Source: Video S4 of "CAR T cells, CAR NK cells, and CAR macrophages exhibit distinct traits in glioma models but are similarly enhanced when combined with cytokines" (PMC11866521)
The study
The authors equip mouse and human T cells, natural killer (NK) cells and macrophages with the same NKG2D-based chimeric antigen receptor (CAR) by mRNA electroporation, and compare them against glioma cells in culture and in mice.

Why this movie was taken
It is the tumour-cells-only control for the live co-culture assays with mouse T cells and NK cells. Mouse GL-261 glioma cells expressing the red fluorescent protein tdTomato were seeded in advance (10,000 per well of a 96-well plate), with no immune cells added. In the companion movies the added immune cells carry ZsGreen (green). Single panel; red is tdTomato in the tumour cells. Images were taken every 10 min on a MuviCyte live-cell microscope; the printed clock (hours:minutes) runs from 00:20 h to 34:20 h. Scale bar 100 µm. The file was matched to Video S4 from the file order, the red-only frames and the tumour cells already spread at the start; the caption supplied does not name the file.

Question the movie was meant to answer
How do the number, shape and area covered by the glioma cells behave over time when no immune cells are present?

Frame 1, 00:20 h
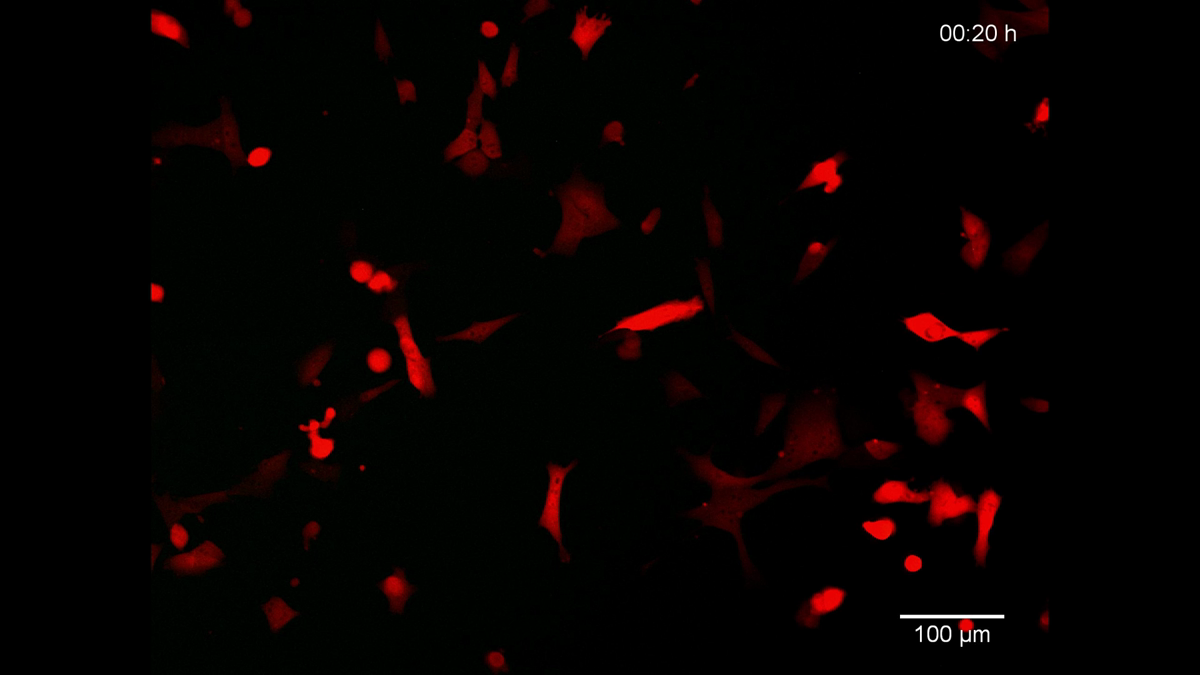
These are GL-261 cells, an adherent mouse glioma line, growing without immune cells. They grip the plastic through adhesions, pull on it with actomyosin, crawl, and round up to divide. tdTomato fills the cytoplasm, so it outlines each living cell, and a cell whose membrane ruptures should lose it. GL-261 cells are known from other work to display NKG2D ligands such as RAE-1, which the CAR would recognise. With no effector present, this well measures the tumour's own growth, movement and background death, the baseline for judging any killing in the companion movies.

At 00:20 the population is sparse but established. Several dozen cells sit singly or in small groups with much free substrate between them, so crowding should not yet limit spreading or division. Most have already attached and polarised into spindles or polygons, and a few are very broad, with long processes. The tdTomato level varies widely, probably through unequal expression, but also because flat cells are thin and rounded cells thick. The compact, bright round cells, about 20 µm across, could be mitotic, loosely attached or dying; one still frame cannot tell. One lobed cell with bulbous protrusions may be blebbing, so some spontaneous death is possible even here.

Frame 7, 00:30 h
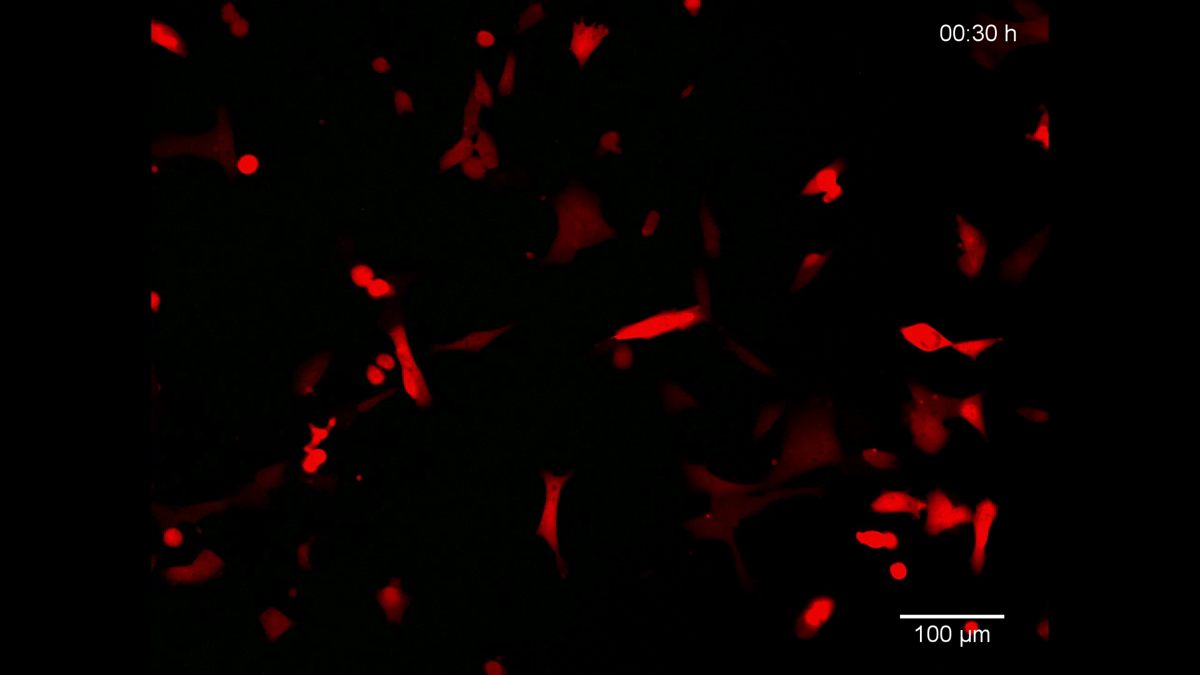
The glioma cells are proliferating. The isolated round cell beside the bright spindle, about 23 µm across, has become two adjoining round cells of about 17 µm, the roughly equal halving expected when an actomyosin ring completes cytokinesis. That identifies this round cell as mitotic, not dying, and the daughters have not yet respread.

Near the top of the field, a thin spindle has been replaced by a compact round cell. It has probably entered mitosis, when cells dismantle most adhesions and stiffen their cortex, although detachment would look similar. Two oval cells toward the left edge have also become rounder.

The lobed cell has reshaped its protrusions within 10 min, and a bright cell among the group near the scale bar has become elongated and knobbly. This suggests active cortical blebbing, but both keep their tdTomato, so neither has visibly ruptured. The flat cells keep their shapes and arrangement; their common displacement is a field shift, not migration.

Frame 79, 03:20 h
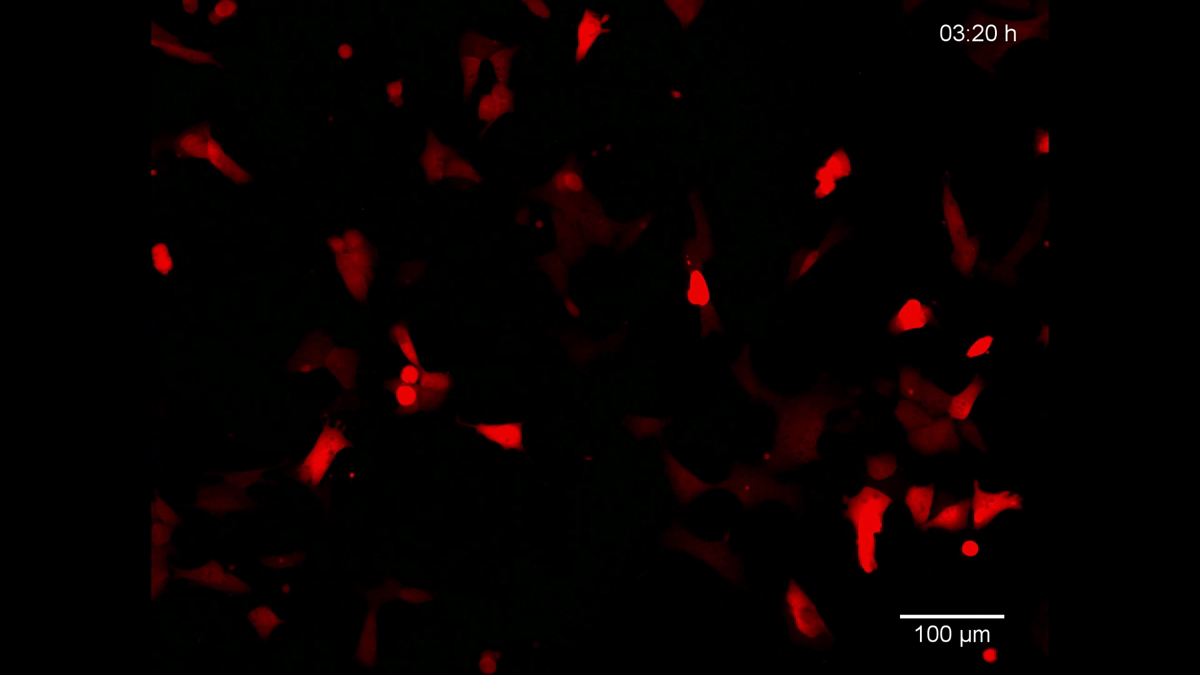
The glioma cells are cycling between rounded and spread states while migrating through open substrate. Near the left edge, a round cell has given way to two spread, adjoining cells, and another lower down became two smaller round ones. Both are probably divisions, the first followed by respreading as the daughters rebuilt adhesions.

The brightest central spindle first contracted into a polygon with long tethers. It then let go and sprang about 60 µm within 10 min as a smooth sphere, too fast for crawling, so stored actomyosin tension probably recoiled it. It stayed round from 02:30 to 02:50, showed two lobes at 03:00, and is now one elongated body. Mitosis with incomplete or hidden cleavage therefore fits at least as well as simple detachment. The lone spindle below centre migrated steadily, roughly 90 µm overall, turning as it went.

The knobbly cell near the scale bar keeps its tdTomato and is now elongated against a neighbour, weakening blebbing as a sign of death. The small round cell beside it has stayed round for nearly 3 h, so it is probably loosely attached or unhealthy rather than in normal mitosis. I see no clear lysis or large gain in coverage.

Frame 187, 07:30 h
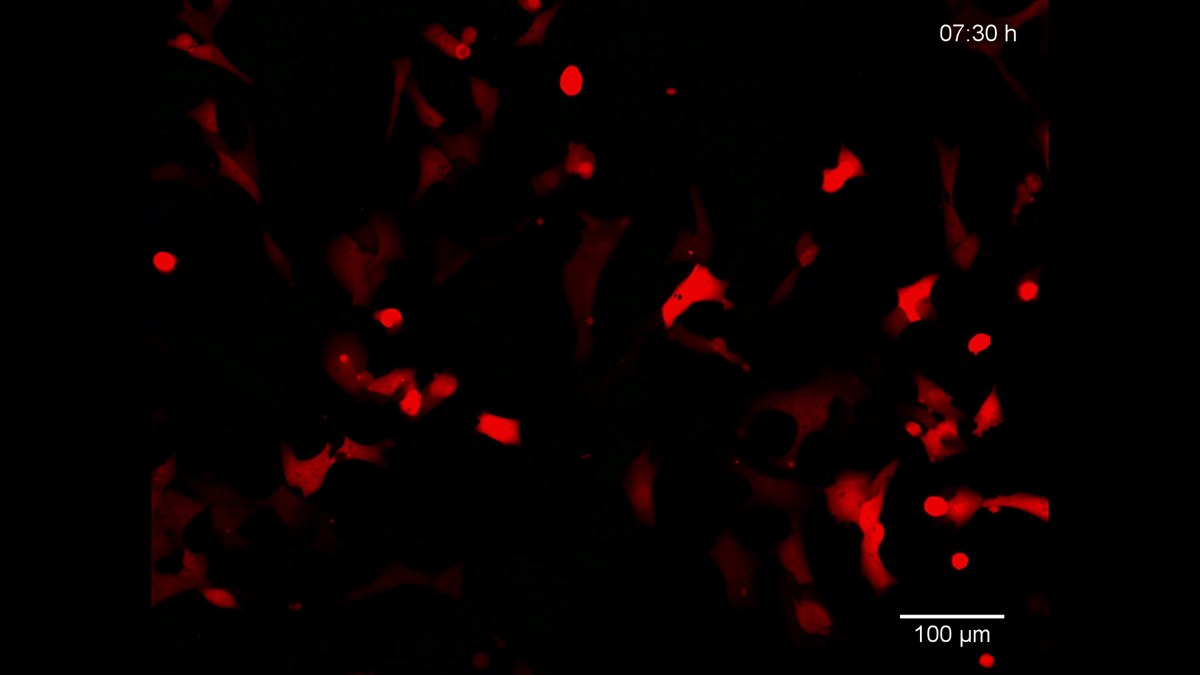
The glioma cells are dividing in local bursts, then rebuilding their grip on the substrate. In the flat, dim colony above the scale bar, several neighbours contracted and rounded between about 04:00 and 05:20, produced pairs of smaller round cells, and were becoming angular and spread again by 07:30. Their close timing suggests they are recent relatives with similar cell-cycle phases. They brightened while round and dimmed on respreading, so the tdTomato change mainly reflects thickness, not expression. A cell just below them passed through a lobed stage and probably divided too, its progeny spreading against the knobbly cell.

The bright central body that was two-lobed at 03:00 has flattened into one broad polygon, with no second cell coming away. Its cleavage may have failed or been only a passing bleb, but saturated tdTomato would also hide a boundary between two daughters pressed together.

Rounding does not always resolve. The brightest cell near the top has stayed compact for nearly 3 h without splitting, probably delayed in mitosis or poorly attached. The small round cell near the scale bar remains round after 7 h, yet keeps its tdTomato, so neither has visibly lysed.

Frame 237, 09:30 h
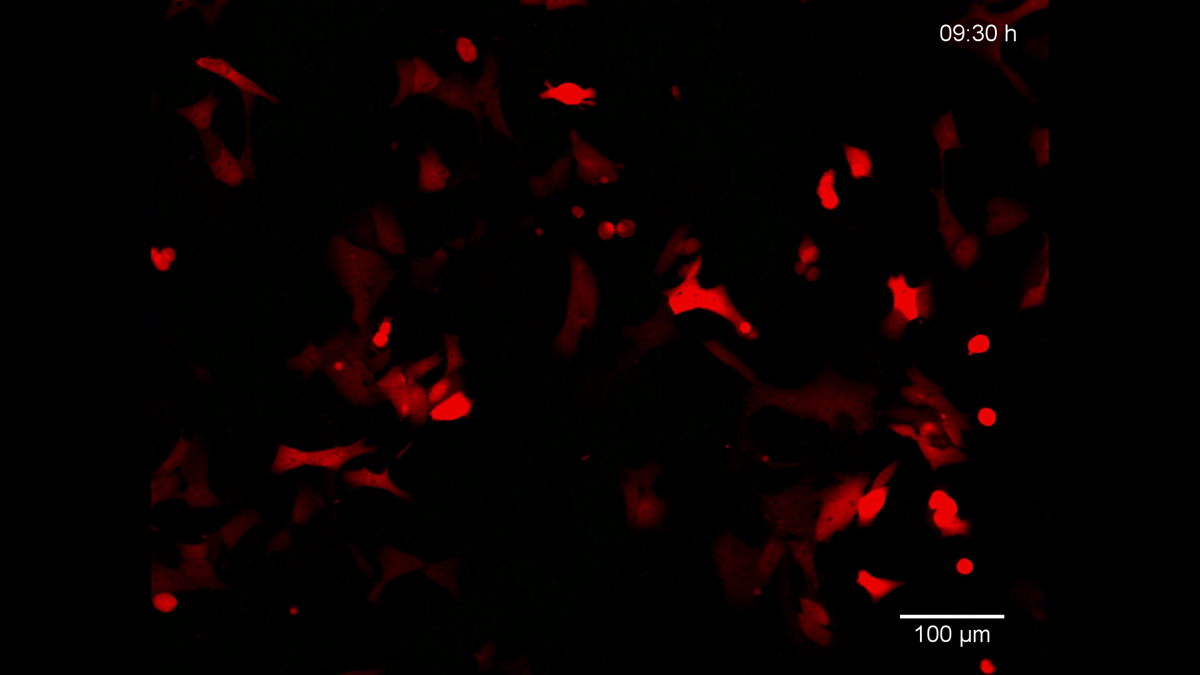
The glioma cells keep alternating between firm attachment and rounding, and detachment alone does not commit them to death. The compact cell near the top has now flattened and put out several processes without splitting, so poor attachment explains it better than a mitotic delay, although exit from mitosis without cytokinesis is possible.

Other rounded cells do divide. In the middle of the field, a cell rounded up beside a flat, dim neighbour by 08:50 and was a pair of similar round cells by 09:10. Above the scale bar, the bright round cell probably became a pair by 08:10, while its neighbour rounded too; they are now a respreading clump.

In the adjacent chain, the thin link broke between 08:30 and 08:50, and the upper and lower cells sprang apart, probably as contractile tension was released. Farther left, a bright cell stretched, retracted its rear and moved about 50 µm to join the cluster.

The small round cell near the scale bar stays round and tdTomato-positive; I see no clear lysis.

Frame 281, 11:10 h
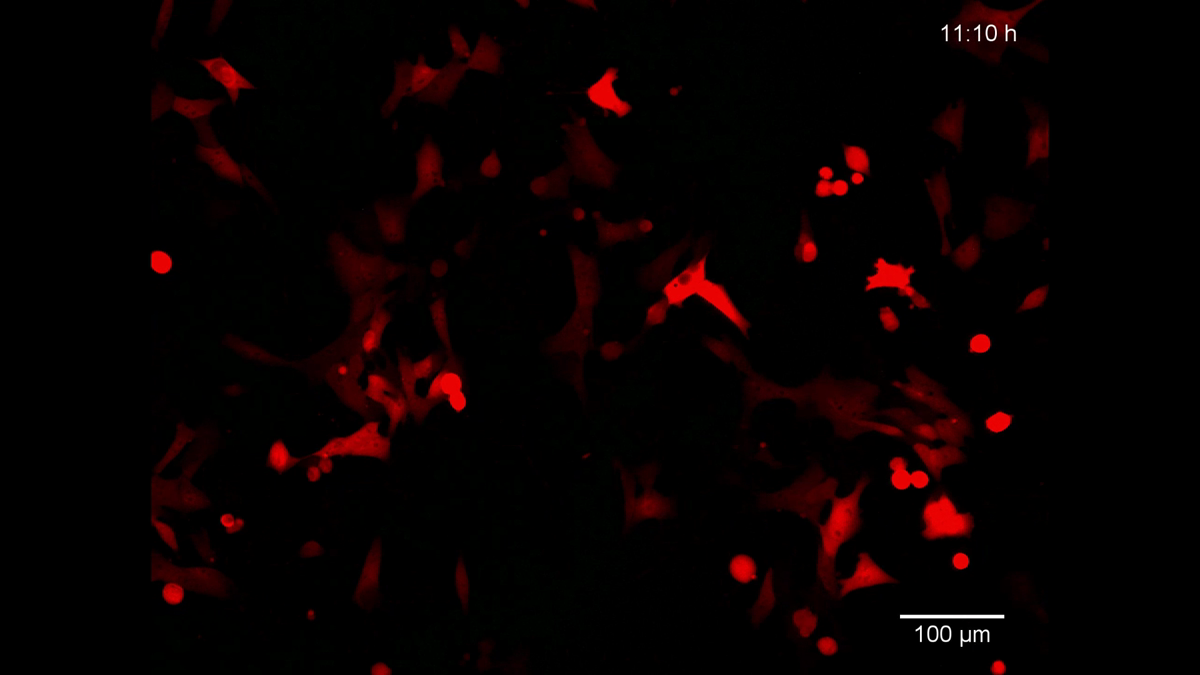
The glioma cells are still dividing, but some divisions look irregular. In the cluster left of centre, the brightest cell rounded by 10:00 and became two adjoining lobes by 10:20, probably daughters. The mid-field pair had begun respreading by 10:00, supporting a completed division. The clump above the scale bar also keeps flattening.

Two other bright cells each apparently gave rise to three round bodies: one at upper right by 10:00, and another between 10:50 and 11:10, when the oval cell beside the bright polygon disappeared. Multipolar mitosis could do this, but so could shed blebs or apoptotic fragmentation; all bodies retain tdTomato.

A very broad, dim cell below them was replaced by a large, bright sphere between 10:30 and 10:50, probably entering mitosis. Lower left, two flat linked cells separated into spindles about 85 µm apart by 10:20, consistent with tension release. A rounded cell near the left edge is now ring-like with small attached bodies, possibly dying. Rounding temporarily lowers coverage without implying fewer cells.

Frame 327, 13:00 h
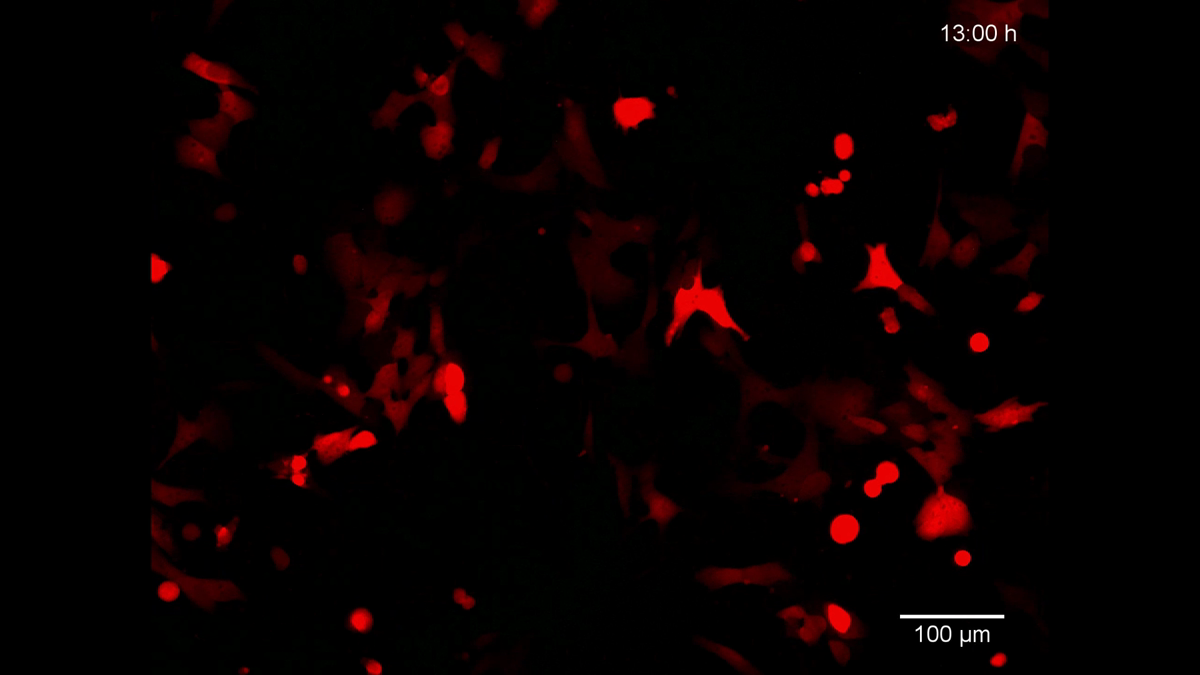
The glioma cells are moving through another wave of division. The large sphere flagged at 11:10 was mitotic: it became two adjoining lobes by 11:50, and by 12:40 had flattened into a dim strip, either daughters lying together or a binucleate cell. Its bright polygonal neighbour narrowed, let go and became a sphere nearly 30 µm across by 13:00, probably entering mitosis. The triangular cell below rounded by 11:40, showed two lobes at 12:10, then drew back into one elongated outline by 12:40, so cleavage may have stalled or its daughters may overlap. Near the bottom, the two spindles that had sprung apart rounded within about 10 min of each other and became lobed, one by 12:20 and the other by 12:50. Such close timing suggests sister cells dividing together, though detachment with blebbing is possible for the first.

The three-bodied cell above the scale bar became two bodies by 12:00, weakening multipolar mitosis in favour of a retracted bleb or incomplete cytokinesis. The upper-right small bodies still have not respread, which now favours fragmentation.

Left of centre, a round cell broke into knobbly bodies by 12:20, possibly apoptosis, though a blebbing division remains possible. So rounding feeds growth, but some cells may die without immune attack.

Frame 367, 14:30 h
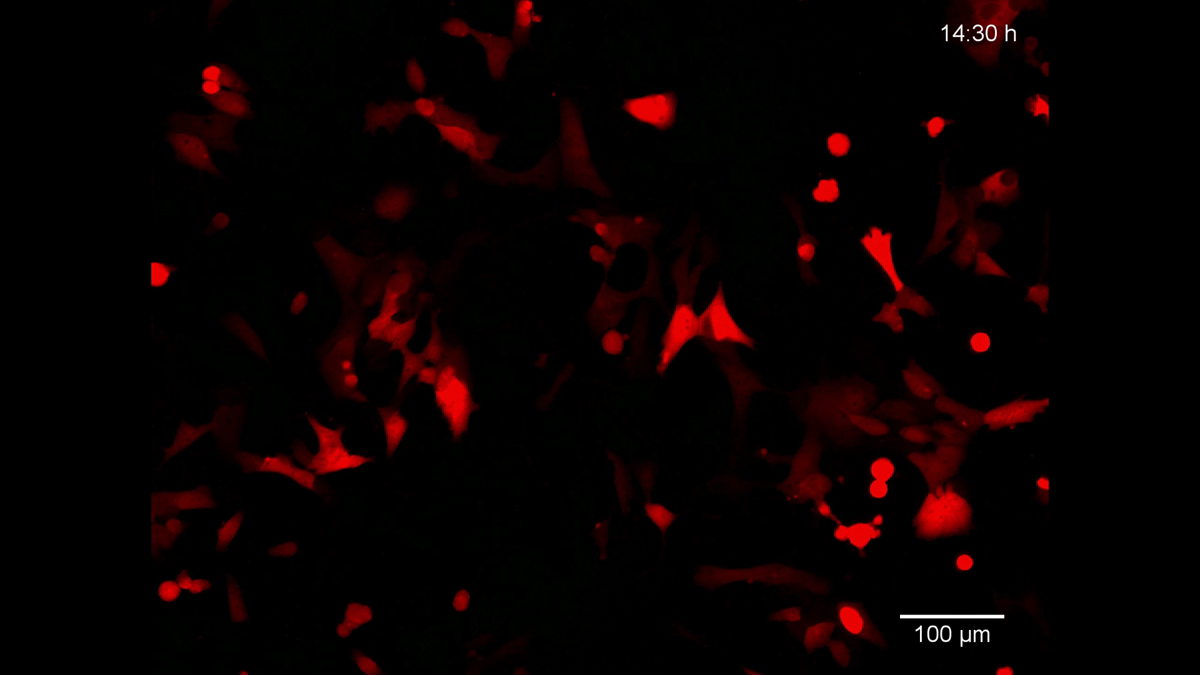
The glioma cells are still dividing, and several suspected deaths now look reversible. A small round mid-field cell became a pair by 13:10 and was flattening by 14:20. The broad, dim cell above it pulled in by 13:30, became a tethered sphere, and left two small bodies, probably daughters. Its lower neighbour has now rounded too. At upper left, a flat cell rounded by 14:00 and is a pair at 14:30, a clean division.

The knobbly bodies left of centre have respread into angular cells, so blebbing during division fits better than my earlier apoptosis reading. The upper-right bodies below the bright oval cell have drawn into one lobed clump, arguing against separated fragments. The bright central polygon, a single outline since its two-lobed stage at 03:00, now looks like two triangular cells pulling apart. That favours a mitosis at 03:00 whose daughters stayed pressed together for about 11 h.

The nearly 30 µm sphere instead became lobed by 13:20, then knobbly and branched. Multipolar division or apoptosis could explain this, but its tdTomato remains.

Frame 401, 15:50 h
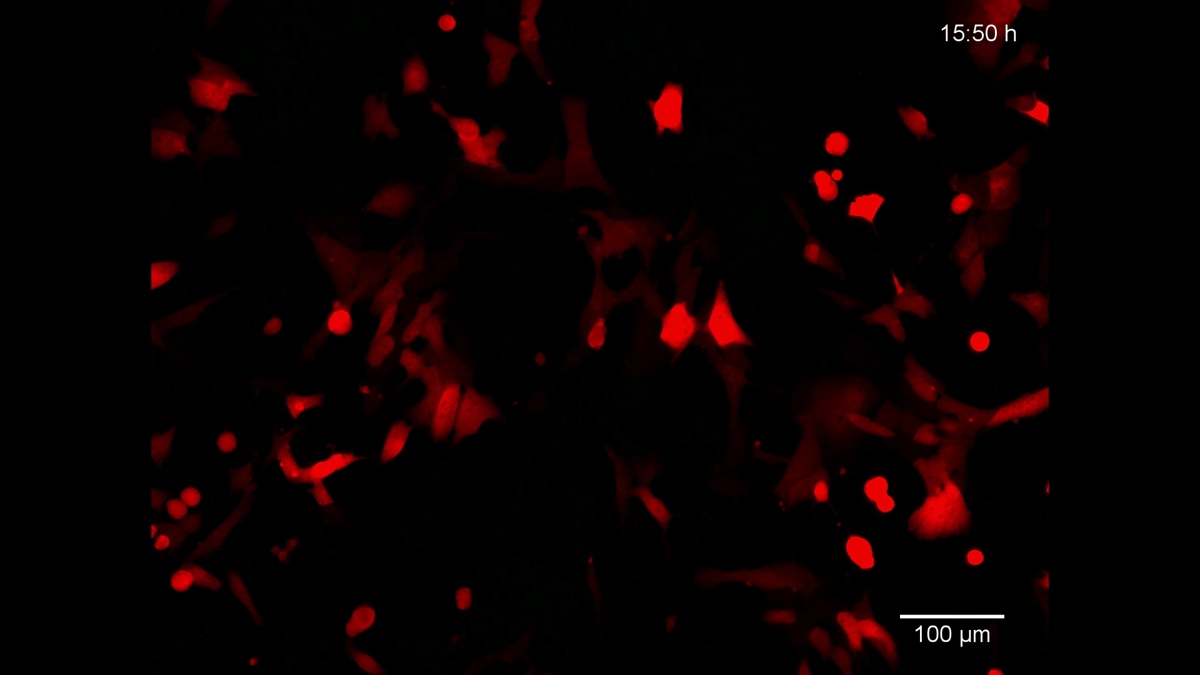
The glioma cells are completing divisions, and another suspected death has proved reversible. The knobbly, branched cell above the scale bar drew its lobes back in and is now a smooth oval. Dynamic cortical blebbing therefore explains it better than apoptotic fragmentation or multipolar division, although it trailed a thin strand to a small body beside its neighbour.

At upper left, the round pair began respreading by 15:10 and is now broad and angular, so daughters can rebuild adhesions within about an hour. Near the left edge, a round cell became a pair by 15:50, probably a division, while another cell left of centre has freshly rounded. The two central bright cells have separated further, supporting two cells.

The bright spindle at upper right stretched its link to a dim neighbour, then recoiled about 40 µm, leaving a stub: tension release. The upper-right clump has separated into lobes again, and the two-lobed cell above the scale bar has not respread for nearly 4 h. Both remain abnormal but tdTomato-positive.

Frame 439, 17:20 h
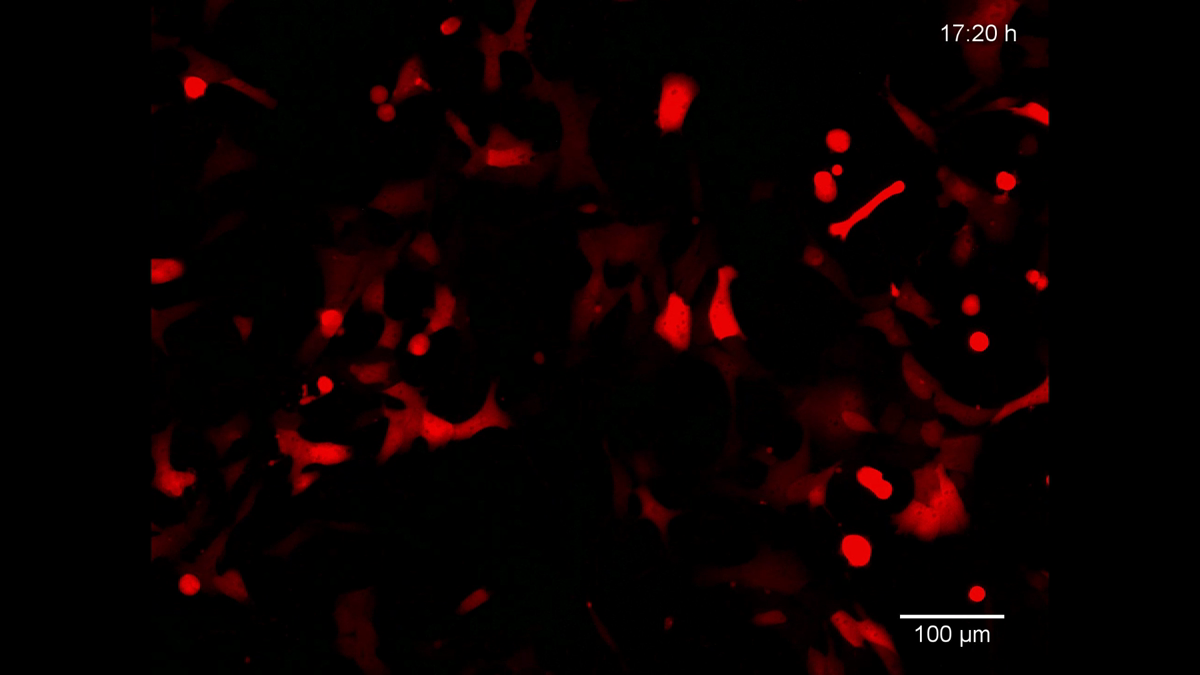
The glioma cells are loosening one colony while dividing and respreading elsewhere. Left of centre, the packed elongated cells slid apart from about 16:40, opening gaps and leaving angular cells joined by stretched processes, so active contractility and motility are rearranging the sheet. One colony cell has freshly rounded.

Near the left edge, the pair seen at 15:50 is spreading. A nearby round cell split by 16:00 and was flattening by 16:20, so some daughters reattach within tens of minutes. Farther up, another cell had become a pair by 17:00.

The bright polygon at upper right drew itself out steadily into a rod about 80 µm long, probably pulling between adhesions at its ends. At upper left, one of the recently respread cells has rounded again, too soon for another mitosis, so detachment is likelier.

Below the colony, a bright cell collapsed into a sphere with small fragments beside it; this could be retraction or early apoptosis. The two-lobed cell still has not respread, and I see no clear lysis.

